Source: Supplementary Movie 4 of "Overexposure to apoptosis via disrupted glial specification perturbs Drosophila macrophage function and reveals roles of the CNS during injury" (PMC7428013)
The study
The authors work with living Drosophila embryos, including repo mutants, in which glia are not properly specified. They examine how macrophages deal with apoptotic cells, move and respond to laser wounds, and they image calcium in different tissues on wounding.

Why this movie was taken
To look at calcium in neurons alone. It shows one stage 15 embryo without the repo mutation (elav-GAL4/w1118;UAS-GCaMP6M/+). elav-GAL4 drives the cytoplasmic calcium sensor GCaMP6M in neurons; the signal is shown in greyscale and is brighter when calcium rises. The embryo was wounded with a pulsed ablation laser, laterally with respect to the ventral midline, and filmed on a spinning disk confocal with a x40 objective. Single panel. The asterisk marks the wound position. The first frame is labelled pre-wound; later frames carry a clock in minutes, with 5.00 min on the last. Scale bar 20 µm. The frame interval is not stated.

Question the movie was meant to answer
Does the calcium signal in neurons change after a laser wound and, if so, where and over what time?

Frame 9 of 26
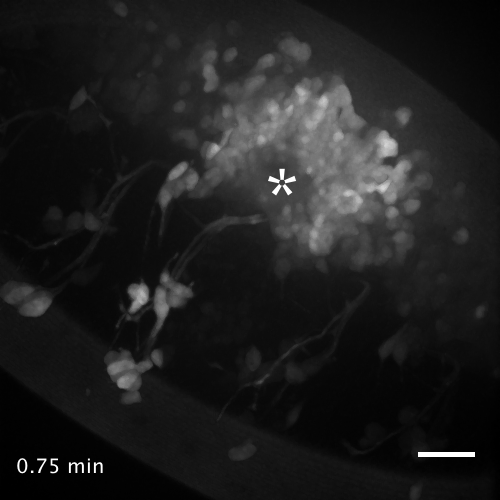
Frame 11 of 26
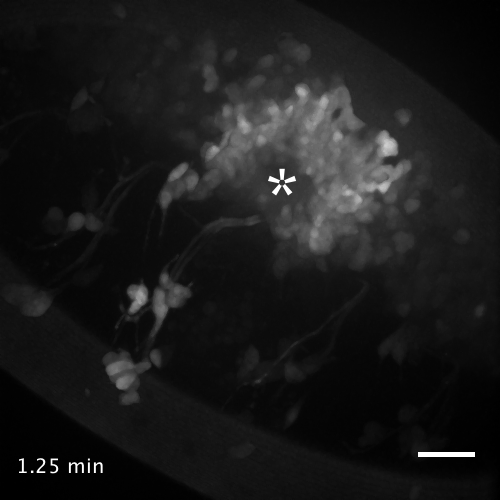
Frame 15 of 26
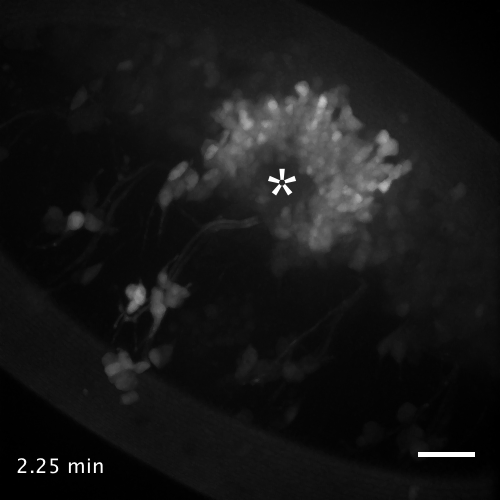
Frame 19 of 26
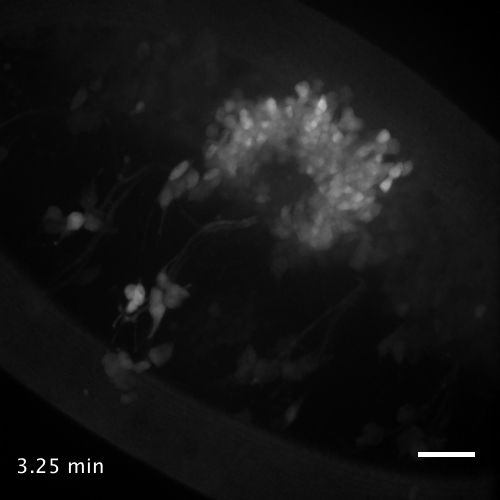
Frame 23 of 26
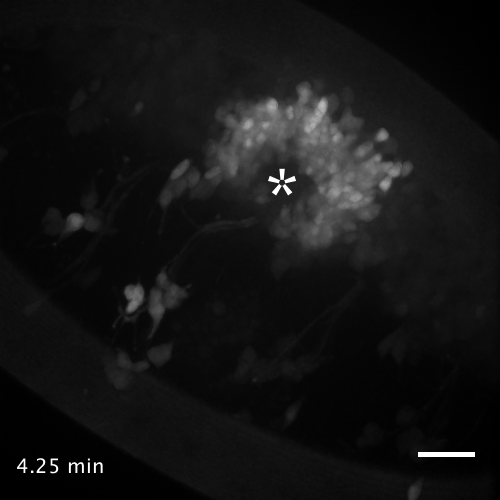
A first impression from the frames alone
Persistent calcium domain stops shrinking and keeps a nearly fixed, roughly half-round outer limit. Frames: the active region contracts quickly for about 0.75 to 1.5 min, then its outline hardly moves until 5 min, although its cells keep dimming slowly. By eye its outer limit lies about 35 to 45 µm from the wound both along and across the cord, so it looks like part of a disc rather than a neuromere or axon-tract pattern. Known: in fly pupal epithelium, a laser wound leaves a ring of surviving cells with torn membranes around the destroyed centre (PMC8476025). Inference: this domain may be the set of neurons with damaged membranes, surrounded by cells that were only briefly triggered. A boundary set by a diffusible signal should blur or drift. Other options are a lasting local signal, failed pumps from energy loss, or a focal plane that cuts the cord unevenly.

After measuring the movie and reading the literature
Wounded fly nerve cord: near neurons stay high
In one laser-wounded fly embryo, calcium rose at once in many nerve cord neurons; five minutes later 15 of 17 measured cell spots within 36 µm of the wound were still clearly raised, against 1 of 14 beyond 48 µm, with a mixed zone between.

When a fly embryo's nerve cord is laser-wounded, neurons far along it light up at once. Most distant ones recover quickly; a group around the wound does not. The first reader saw this group stop shrinking and keep a half-round, nearly fixed edge, and proposed damaged membranes.

What counts against it comes first. No dye, varied laser energy or viability marker is available, so the cause is untested. Only one neuronal embryo exists. The domain is no disc about the wound mark: edges lie at 18-41 µm by sector and the fitted centre is 18 µm away. From 1.5 to 5 min the area still falls by 25-35%.

What holds is a fast contraction followed by a near-stop. The 95th-percentile radius falls from 70-77 µm to about 45 µm by 1.5 min, then to 42-44 µm at 5 min, with little drift. At 5 min, 15 of 17 cell spots within 36 µm keep more than a fifth of their peak, 17 of 26 at 36-48 µm and 1 of 14 beyond 48 µm. Retention follows distance (rho -0.71) more than initial rise (0.34). All distances share a fast decay of about half a minute; inner neurons add a plateau.

Are there two kinds of response? Over the whole cord, two groups fit the 5 min values better than one, and pixels show two peaks. But border cells run from 0.03 to 0.65 without a gap, two groups are favoured already at 0.5 min, only weakly at 1.5 min, and one ratio test fits a line equally well. Cells and pixels disagree at 42-46 µm. I therefore claim a steep, mixed transition, not a sharp line, and no time of splitting.

Another embryo with a ubiquitous sensor shows a similar fall at 30-45 µm in the deep cord slice, softer in the shallower one, with none in epithelium; blur from above limits this. The glial movie does not show it by eye.

Direct damage is my best guess, at 45%. Slow outside-in recovery, known in embryonic epidermis, is close behind. Axon injury may contribute: 2 of 30 peripheral peaks stay high, though 28 recover, as did a nerve spot near the wound.

The paper prints the 0 and 5 min stills (Fig. 8d) and reports lasting calcium at wounds, but quantifies only 0 min. Damage zones are mapped in pupal epithelium. What remains new is a modest distance map for cord neurons.

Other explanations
(1) Lasting local signal or slow outside-in recovery (about 30%). For: half-decay time lengthens inward, 0.28 min at 54-62 µm to 0.83 at 22-30; late/1.5 min ratio falls smoothly from 0.90 at 26 µm to 0.41 at 38 and 0.21 at 46; outline creeps; border cells graded. Against: inner plateau and late two-group distribution, though a threshold on a smooth signal could give both. Five minutes is too short to separate it from damage.
(2) Injured axons as the main cause (about 10%). For: of 30 peripheral peaks at 45 µm or more, 2 keep >20% of peak (0.43 at 71 µm, 0.21 at 56 µm); three hand-placed peripheral spots at 54-69 µm also keep about 20-40% of peak, some possibly the same cells. One of the two peaks late (0.25 min). Against: 28 of 30 recovered, and a nerve spot 26 µm from the wound recovered. Axons were not traced.
(3) Geometry, projection and focus (about 12%). For: lateral clipping by the cord edge, unequal sectors, and a medial limit already at 51.5 µm at 0 min. Against: outer cord cells were well lit at 0 min and lost signal without drift.
(4) Threshold or bleaching (<5%): limit similar with fixed and scaled thresholds; bleaching would not follow distance.

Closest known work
Nearest: PMC8476025 (opened), pulsed-laser wounds in fly pupal epithelium: nested damage zones; torn-membrane cells admit calcium at once, many survive, and signal spreads about 20 µm further. Same: nested damaged and merely signalled cells. Different: epithelium, zone read from first frame, no neurons, no persistence map. 
PMC3629559 (opened): stage 15 embryo epidermis, flash to 39 µm from the wound margin, resolving distal to proximal in about 15 min. Same: outer cells recover first; this covers much of the present result. Different: tissue. 
PMC7928400 (opened): cultured neurons after laser shockwave recover in about 20-130 s, two outliers stay high; no border. 
PMC8998891 (opened): scratch raises calcium within 150-200 µm in neuron-glia culture. 
PMC10050709, PMC7895973, PMC11379402, PMC3264548: search openings only.
Left as new: a measured distance map of persistent against recovering cord neurons, in one embryo. I found none in my searches.

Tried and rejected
Disc centred on the mark: rejected. Strictly fixed outline: rejected (overlap 0.64). Late domain as merely the brightest part at 0 min: overlap with the equal-area 0 min contour only 0.62, and location matters at matched brightness. Sharp two-class border: narrowed after exact cell counts, because border cells are continuous. Coexistence of two pixel modes at 34-42 µm may partly be cell against gap pixels. 'A few' persistent peripheral cells: narrowed to 2 of 30 detected peaks. Pixel and grid samples are spatially correlated, so their BIC values are descriptive. Distances assume the asterisk is the wound centre and a straight cord band set by eye; spots are two-dimensional positions in a projection.

